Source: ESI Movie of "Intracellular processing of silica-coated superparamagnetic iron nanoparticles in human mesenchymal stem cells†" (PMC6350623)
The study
The authors work with silica-coated superparamagnetic iron particles (SiMAG, about 1 µm across, clusters of iron cores in a silica coat) and an immortalised human bone-marrow mesenchymal stem cell line (hMSCs). They use flow cytometry, super-resolution microscopy and pH nanosensors to ask how cells handle the particles.

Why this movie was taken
It is part of the basic description of dosing hMSCs with SiMAG. It is a single-panel, greyscale, transmitted-light time-lapse with no labels, clock or scale bar. The file has no descriptive caption; it is matched to the only movie cited in the text. In the paper's loading experiments, particles were put on cell monolayers for 24 hours in serum-free medium, at a range of doses; the dose, frame interval, duration and scale of this movie are not stated. The small dark grains are presumably the SiMAG particles, but no label says so.

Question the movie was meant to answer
What happens between the cells and the particles over time after SiMAG is added to the culture?

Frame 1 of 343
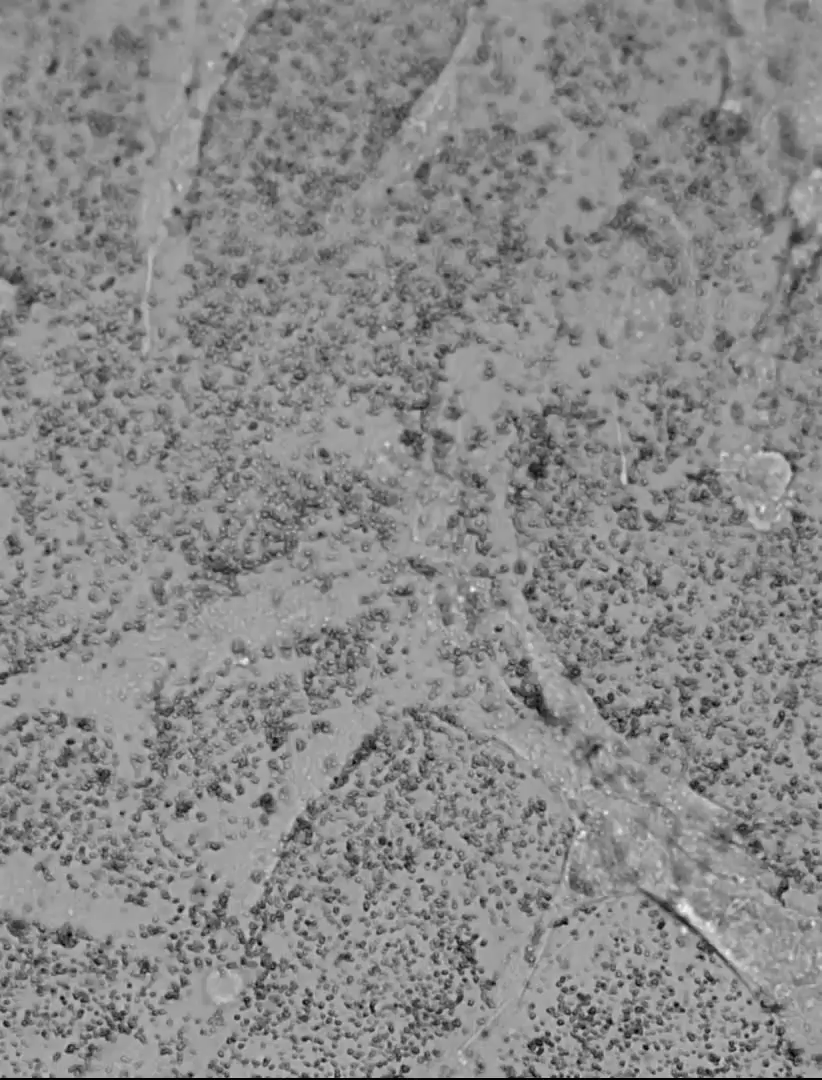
Human mesenchymal stem cells are lying in a dense bed of grains, presumably SiMAG, and most of that load still appears to be outside them. These adherent, fibroblast-like cells crawl by pushing out thin, actin-driven lamellae and pulling in their tails, so they can sweep a large area of the dish. Particles about 1 µm across are heavy enough to sediment, and in other cells objects of this size are usually engulfed by actin-dependent routes such as macropinocytosis or phagocytosis, then passed to endosomes and lysosomes. The movie asks whether the cells merely touch the particles or gather and keep them.

The cells are well spread, with long, branching bodies and fine processes that suggest live, attached cells. Grains are crowded on the open substrate but sparse over many cell bodies and broad, thin extensions, while some pile up darkly along cell margins. This pattern could mean that cells have already begun collecting or pushing grains aside, or that few settled on them; one frame cannot decide. Transmitted light also cannot separate grains on a cell from grains inside it. One compact, knobbly body on the right is probably a rounded, blebbing cell or debris, whose viability is unclear.

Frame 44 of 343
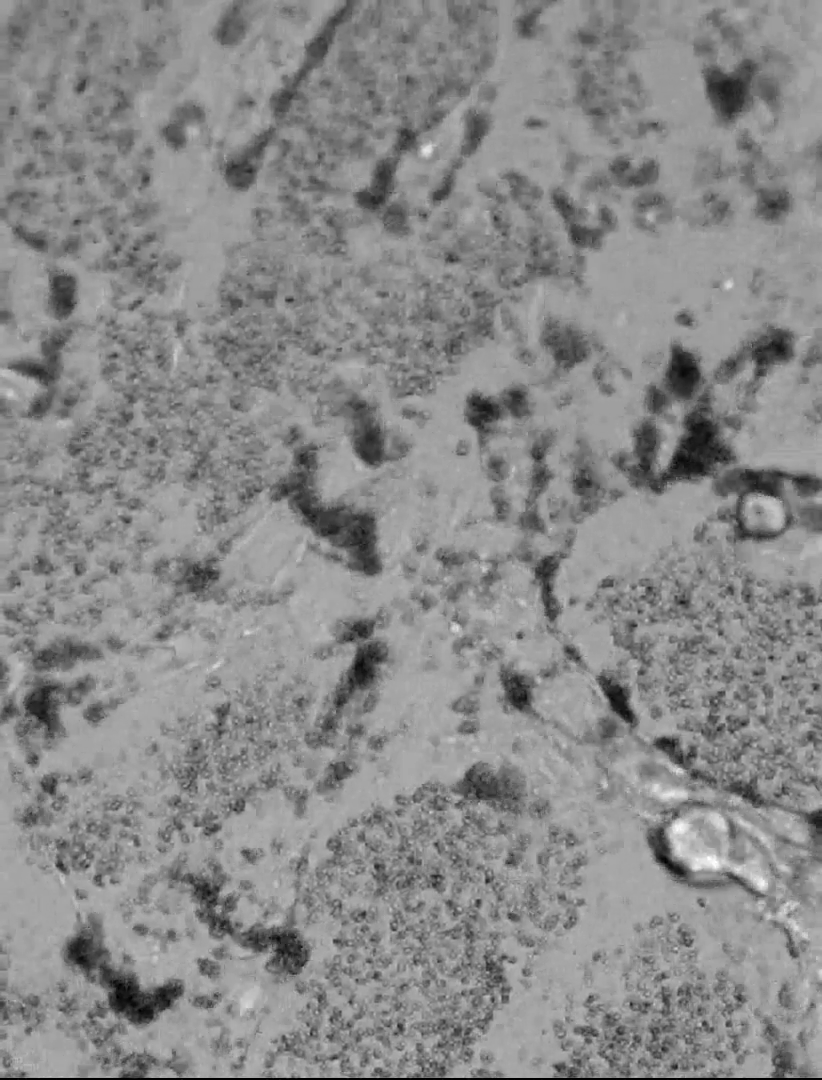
The stem cells are actively gathering the grains, which settles the first note's doubt in favour of collection. Around the cells the bed is being stripped bare, and the missing grains reappear as dense clumps. They line up along cell margins early on, then merge into fewer, larger masses on or beside the cells. Grains in islands away from the cells stay dispersed, so gathering appears to need cell contact; spontaneous clumping should have affected the islands too.

Probably the grains stick to the membrane and actin rearward flow carries them inward as lamellae sweep the substrate, adding to simple pushing. The edge-hugging clumps suggest much of the load is still on the surface, but uptake may have begun.

On the flank of the lower-right bundle, a small cell pulls in its processes, rounds into a refractile sphere and flattens again without splitting, so this was probably contraction or partial detachment. A larger bright body then rounds up beside it. At the right, the knobbly body spreads into a thin disc over bared ground, then vanishes within one frame; a refractile sphere with a dark load takes its place, either the same cell snapping round or one arriving from beyond the field. Division, stress or death could explain the two rounded bodies now present.

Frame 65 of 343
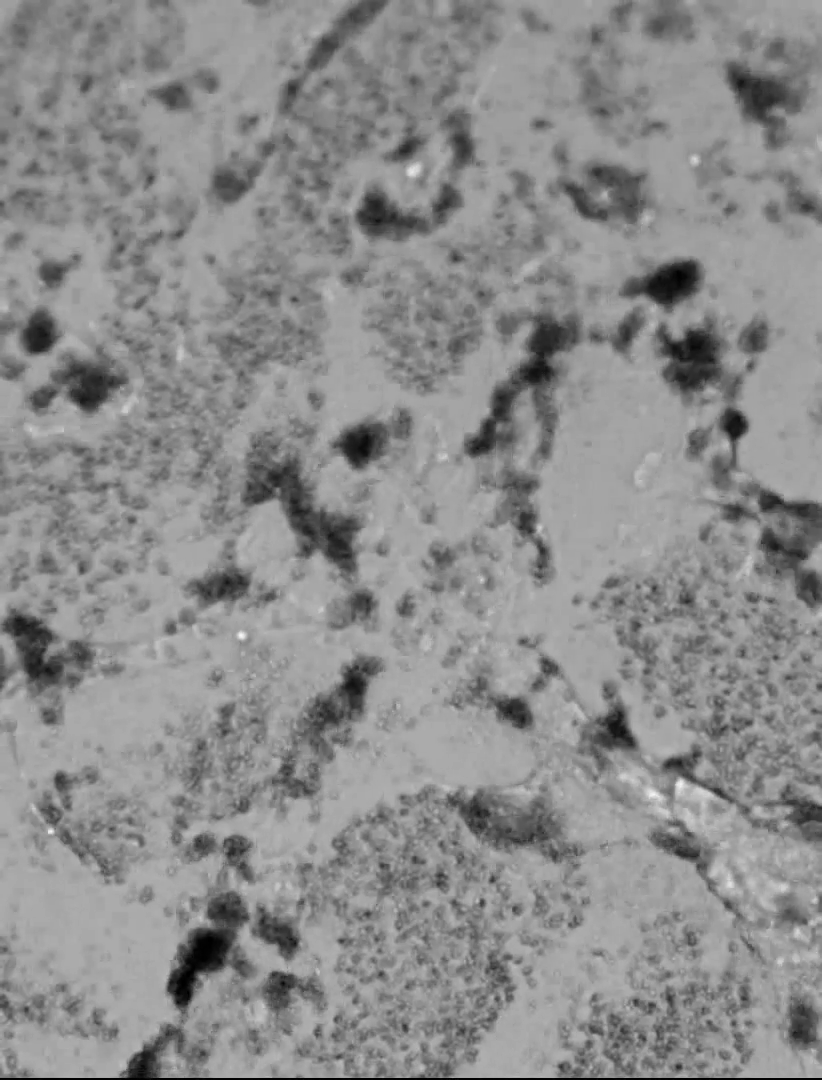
Two stem cells divide, which settles the open question about the rounded bodies. The sphere on the right splits into two refractile daughters that soon flatten, and the swelling on the lower-right cell pinches into two lobes that also spread back down. The earlier suggestion of contraction, stress or death is therefore better read as mitotic rounding. At least these cells can complete division amid the grains, with dark clumps close beside the right-hand pair, though how the load is shared between daughters cannot be followed.

Gathering continues meanwhile. Cells erode the upper-middle island to a small remnant, while lower islands with less cell contact barely change. Strings of grains condense into compact masses that shift position, probably carried by moving cells. Near the top, grains curve around a clear, rounded centre, possibly a nucleus. That would fit endosomes being drawn inward by dynein along microtubules, but surface-held grains could look the same.

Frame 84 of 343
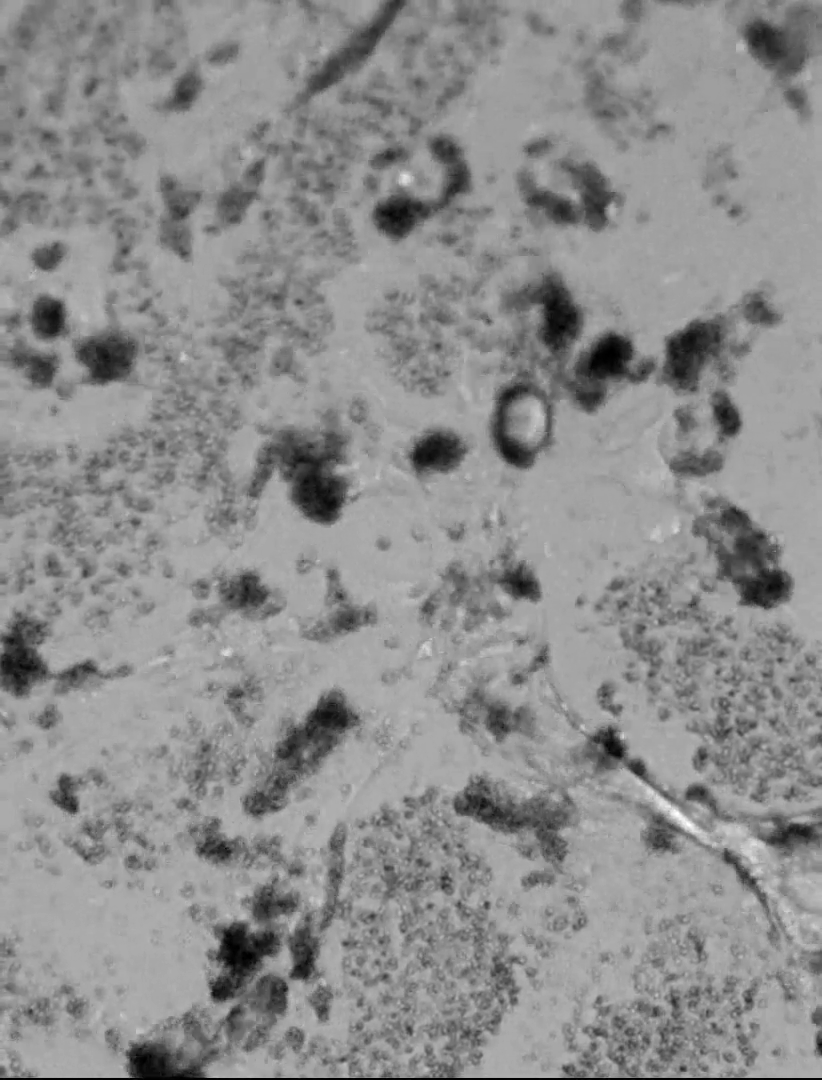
A third stem cell is rounding up, probably for mitosis, and it takes its grains with it. The cell in the upper middle, outlined earlier by a loose string of grains, shortens into an oval and then a compact, bright-centred body, leaving fine threads below that are probably retraction fibres. In mitotic cells generally, adhesions loosen while cortical actomyosin tightens and pressure rises, and the two earlier divisions favour that reading. No split is visible yet, so stress or detachment remains possible. The grains stay with the shrinking cell, so many are bound to it or inside it, although refraction at its edge may darken the rim.

Elsewhere, grains form rings or horseshoes around clear centres in two cells near the top and in others at the right. This repetition strengthens the case for perinuclear gathering, and probably for uptake, but does not prove it. The lower-right cell draws into a narrow, bright strand, while the lower islands stay largely uncollected.

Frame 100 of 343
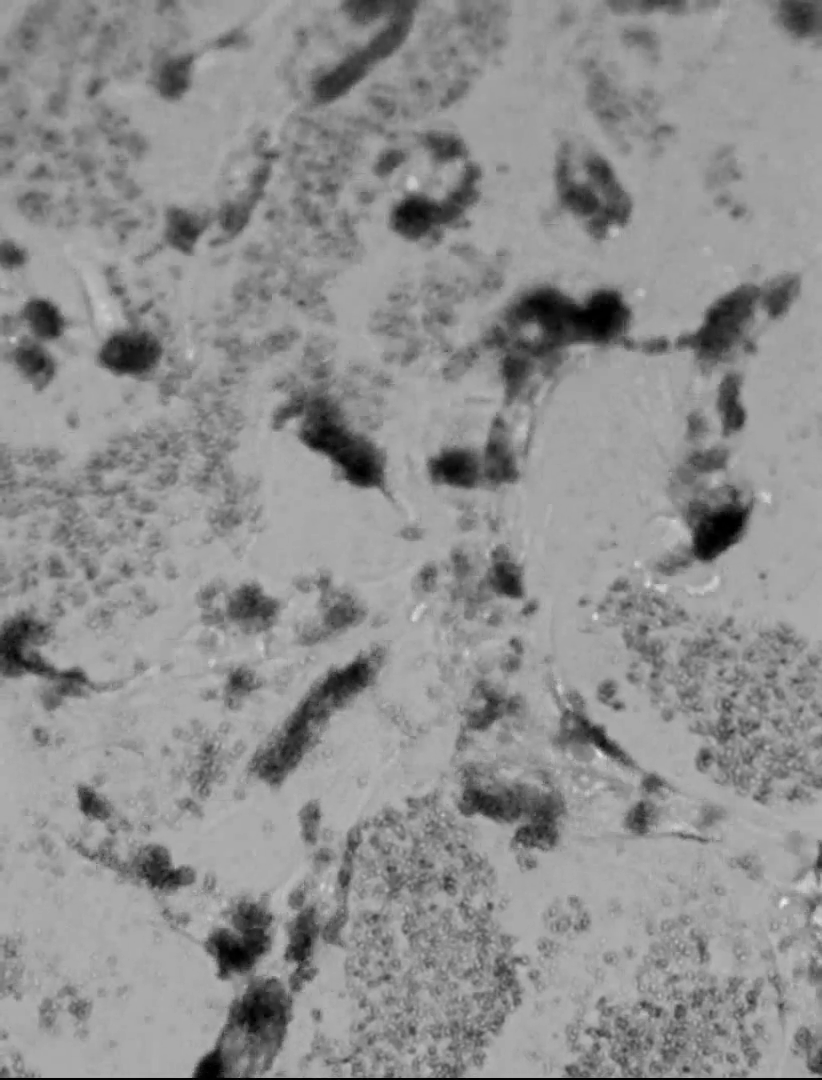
The third rounded stem cell completes division, confirming mitosis over stress or detachment. It quickly pinches into two refractile daughters, then both flatten and lengthen more slowly, as cells do when cortical tension falls and adhesions re-form. Dark material remains along the daughters after their bright, rounded optics fade, so the earlier rim was not only refraction, and the cell probably passed some grains to both. The share each received cannot be measured, partly because the lower daughter comes to lie against a neighbouring clump.

At the right, a loaded cell packs its loose grains into a dense mass while bright, changing folds flicker at its edge. These look like membrane ruffles, which in other cells can drive macropinocytosis, but no grain is seen entering; instead an arm of grains extends out of the mass into the ruffle-fringed lobe. Near the top, neighbouring loads draw together into a dark arch, so some compaction comes from cells meeting. The bright lower-right strand thins and snaps within about two frames: its upper end springs back into a fan and its lower end withdraws toward the edge of the field. Such recoil shows the strand was under tension, probably actomyosin-driven. The lower islands remain largely uncollected.

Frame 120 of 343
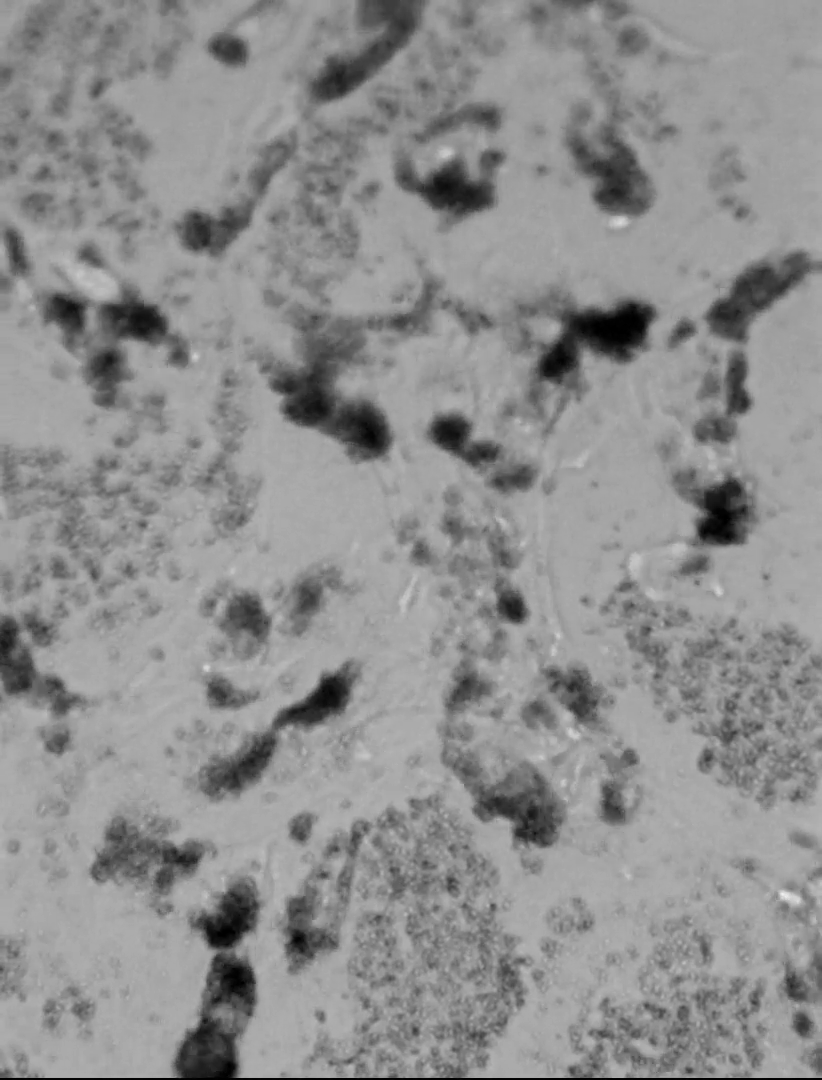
The stem cells finish sweeping up the upper-middle remnant, and quickly. Its loose grains first crowd together, then collapse into a thin strand and a blurred patch beside the left-hand clump, leaving bare substrate. Grains pulled into a line suggest traction by a thin cell edge or process, probably actomyosin-driven, although the cell edge is too faint to follow. The lower islands barely change, again tying clearance to cell contact.

Collected loads also come apart, so the earlier picture of steady merging needs amending. The dark arch loses its lower limb, which closes into a small ring and then compacts, while its grain bridge to the right thins and breaks. In the centre-left, a rod-shaped load stretches into two masses joined by a narrow neck. No bright, rounded stage precedes this, so overlapping cells moving apart, or one cell redistributing its grains, fits better than mitosis. At the right, the arm of grains separates from the compact load and stays as a small strip inside the ruffle-fringed lobe, which may be a second cell or a part of the first. Uptake is still not directly visible.

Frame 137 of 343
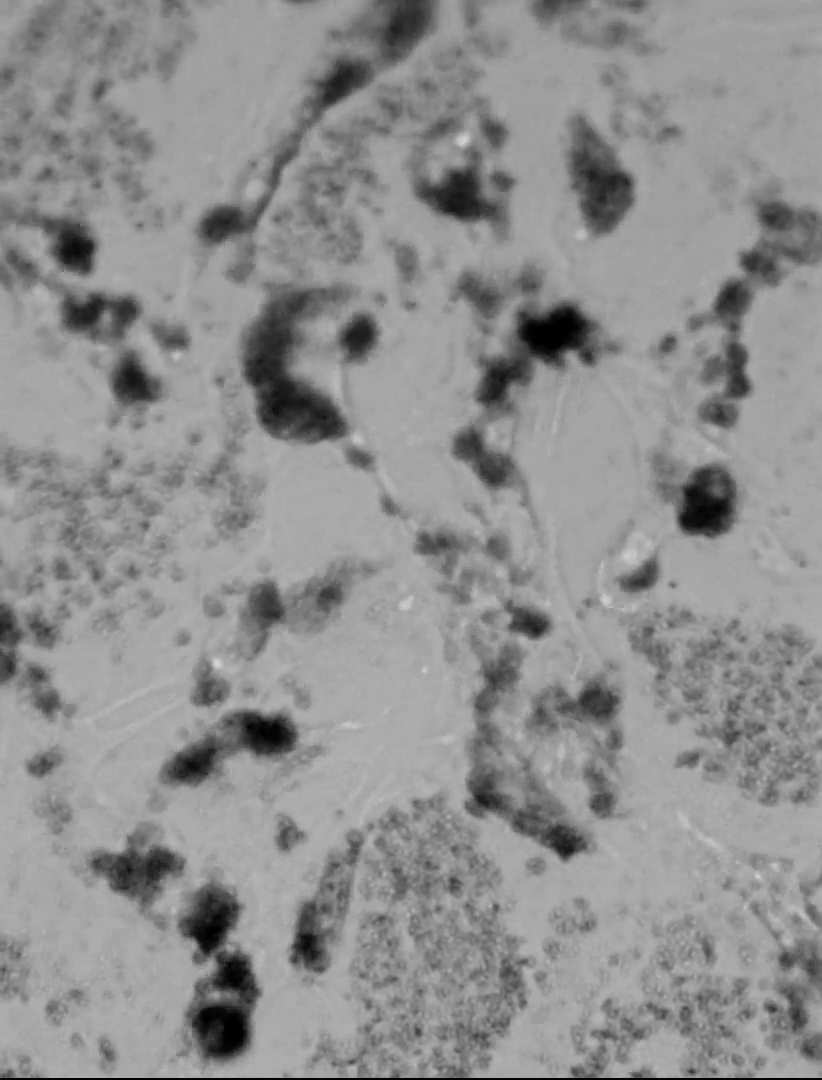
The stem cells now mostly rearrange loads they already hold. The left-hand mass draws out a tapering, grain-filled tail along a thin cell process; later the tail thins to a few beads while the main mass bends into a crescent. Meanwhile a compact load leaves its neighbours, slowly at first, then crosses bare-looking ground into the crescent's hollow. Such directed travel suggests a thin, nearly invisible cell is carrying it, through actin flow if it is on the surface or along microtubules if inside.

The centre-left load shortens and stretches again without parting, which strengthens the idea of one cell redistributing grains. Near the top, one load takes on a spindle-like cell outline and another stretches into a strand, probably as their cells elongate.

At the right, the ruffling lobe draws away from the rounder main load and its strip of grains packs into a small crescent-shaped clump. Because these grains came out of the main load rather than the nearby island, the clump is a divided load, not a fresh capture. The lower islands barely change.

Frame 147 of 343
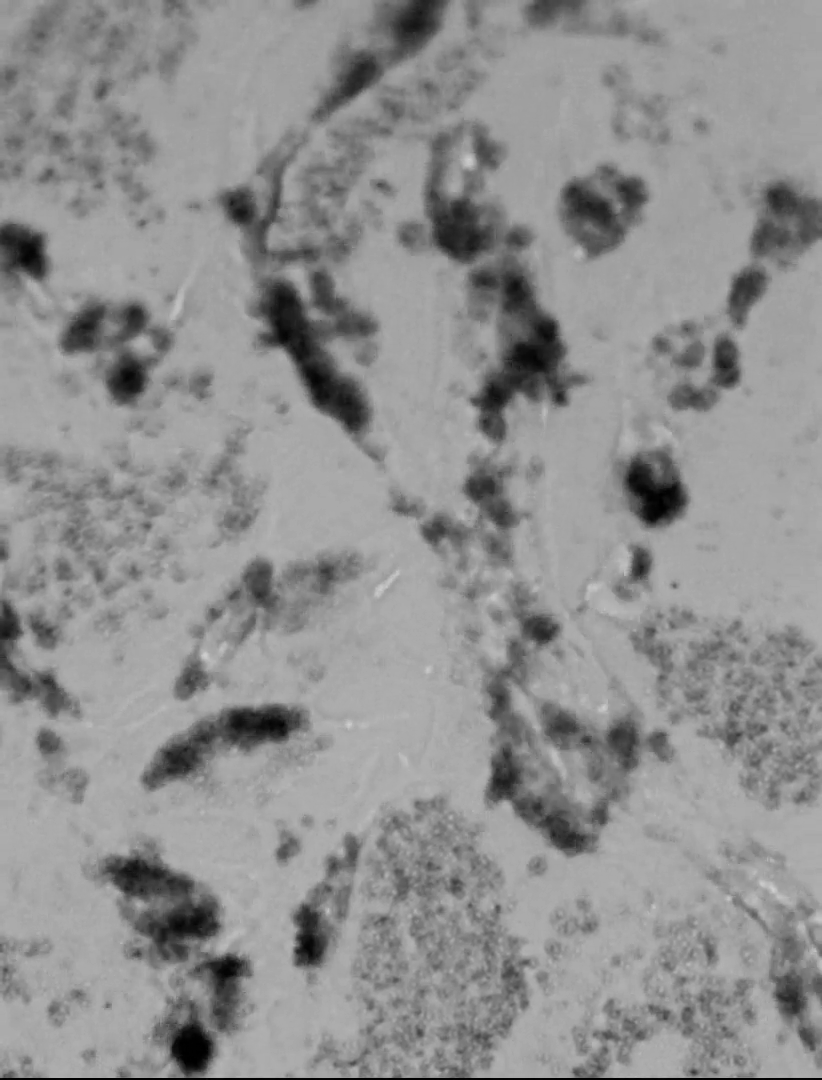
The stem cells keep reshaping their loads, and the changes speed up in the second half of the interval. The crescent straightens into a dense rod, while the compact load in its hollow loosens, lengthens and comes to lie alongside. Both changes fit a cell elongating under actomyosin tension, with attached or internal grains following its shape. Near the top, the spindle-shaped load shortens into a knobbly rosette without the bright, rounded optics of the earlier divisions, so retraction is likelier than mitosis. At the right, part of a beaded string opens into a ring around a clear centre, possibly grains gathering around a nucleus.

Some collection also continues: grains line up along the lower edge of the small upper island, which shrinks, suggesting a thin cell margin is dragging them. The lower islands hardly change. The right-hand main load moves away from its old site, while the small clump stays in the ruffling lobe, so its uptake remains unproven.

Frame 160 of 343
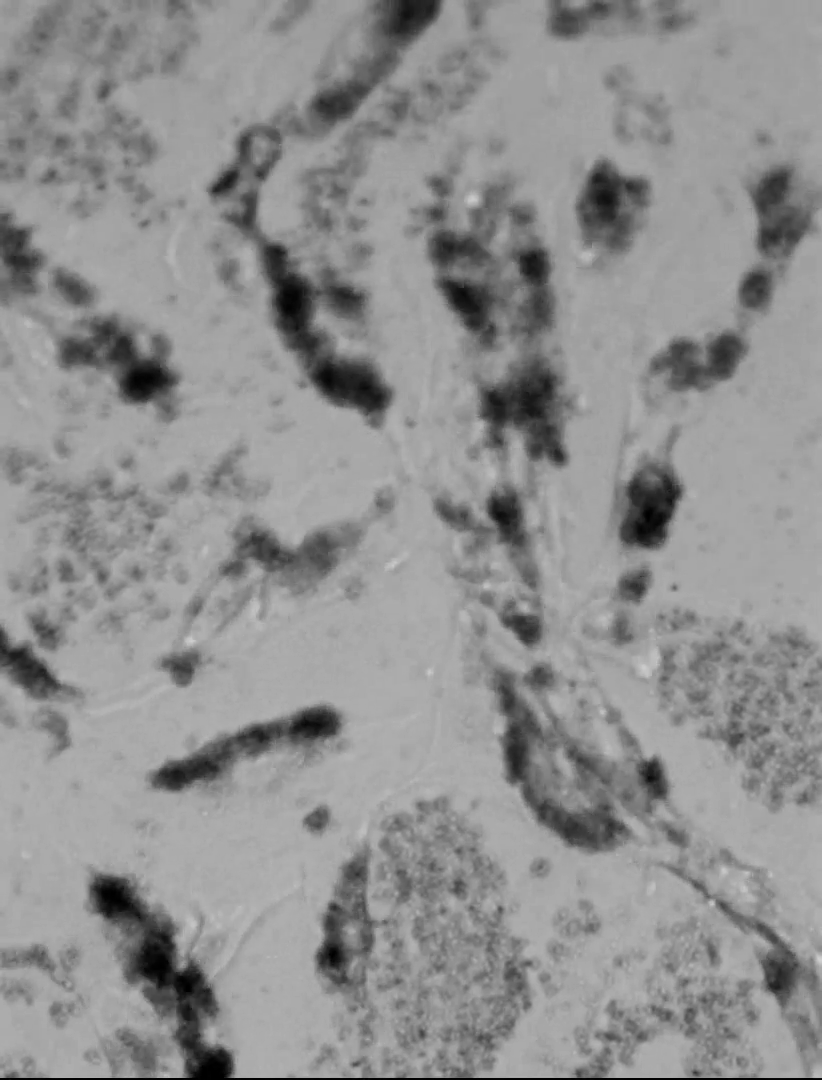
The stem cells are mostly stretching and opening out loads they already hold. Near the top, the packed mass loosens gradually into upper and lower clusters linked along one side, with a paler zone between them. That would suit a spreading cell whose grains lie around its nucleus, although two cells sliding apart could look the same. At lower left, two loads draw into one continuous chain, while the ring-like load in the lower centre narrows into an open arc in line with a diagonal bundle of cell processes. Both probably reflect cells elongating under actomyosin tension.

The ring at the right closes back into clumps, which weakens its earlier reading as grains around a nucleus. A smaller ring forms at upper left and then doubles; a looped process or vacuole is possible.

Some clearance continues as the small upper island thins. At the right, the ruffling lobe slides forward to the island's edge, leaving the small clump behind, and a new grey patch gathers just behind its bright leading margin. This looks like fresh collection at an active cell edge, without visible engulfment.

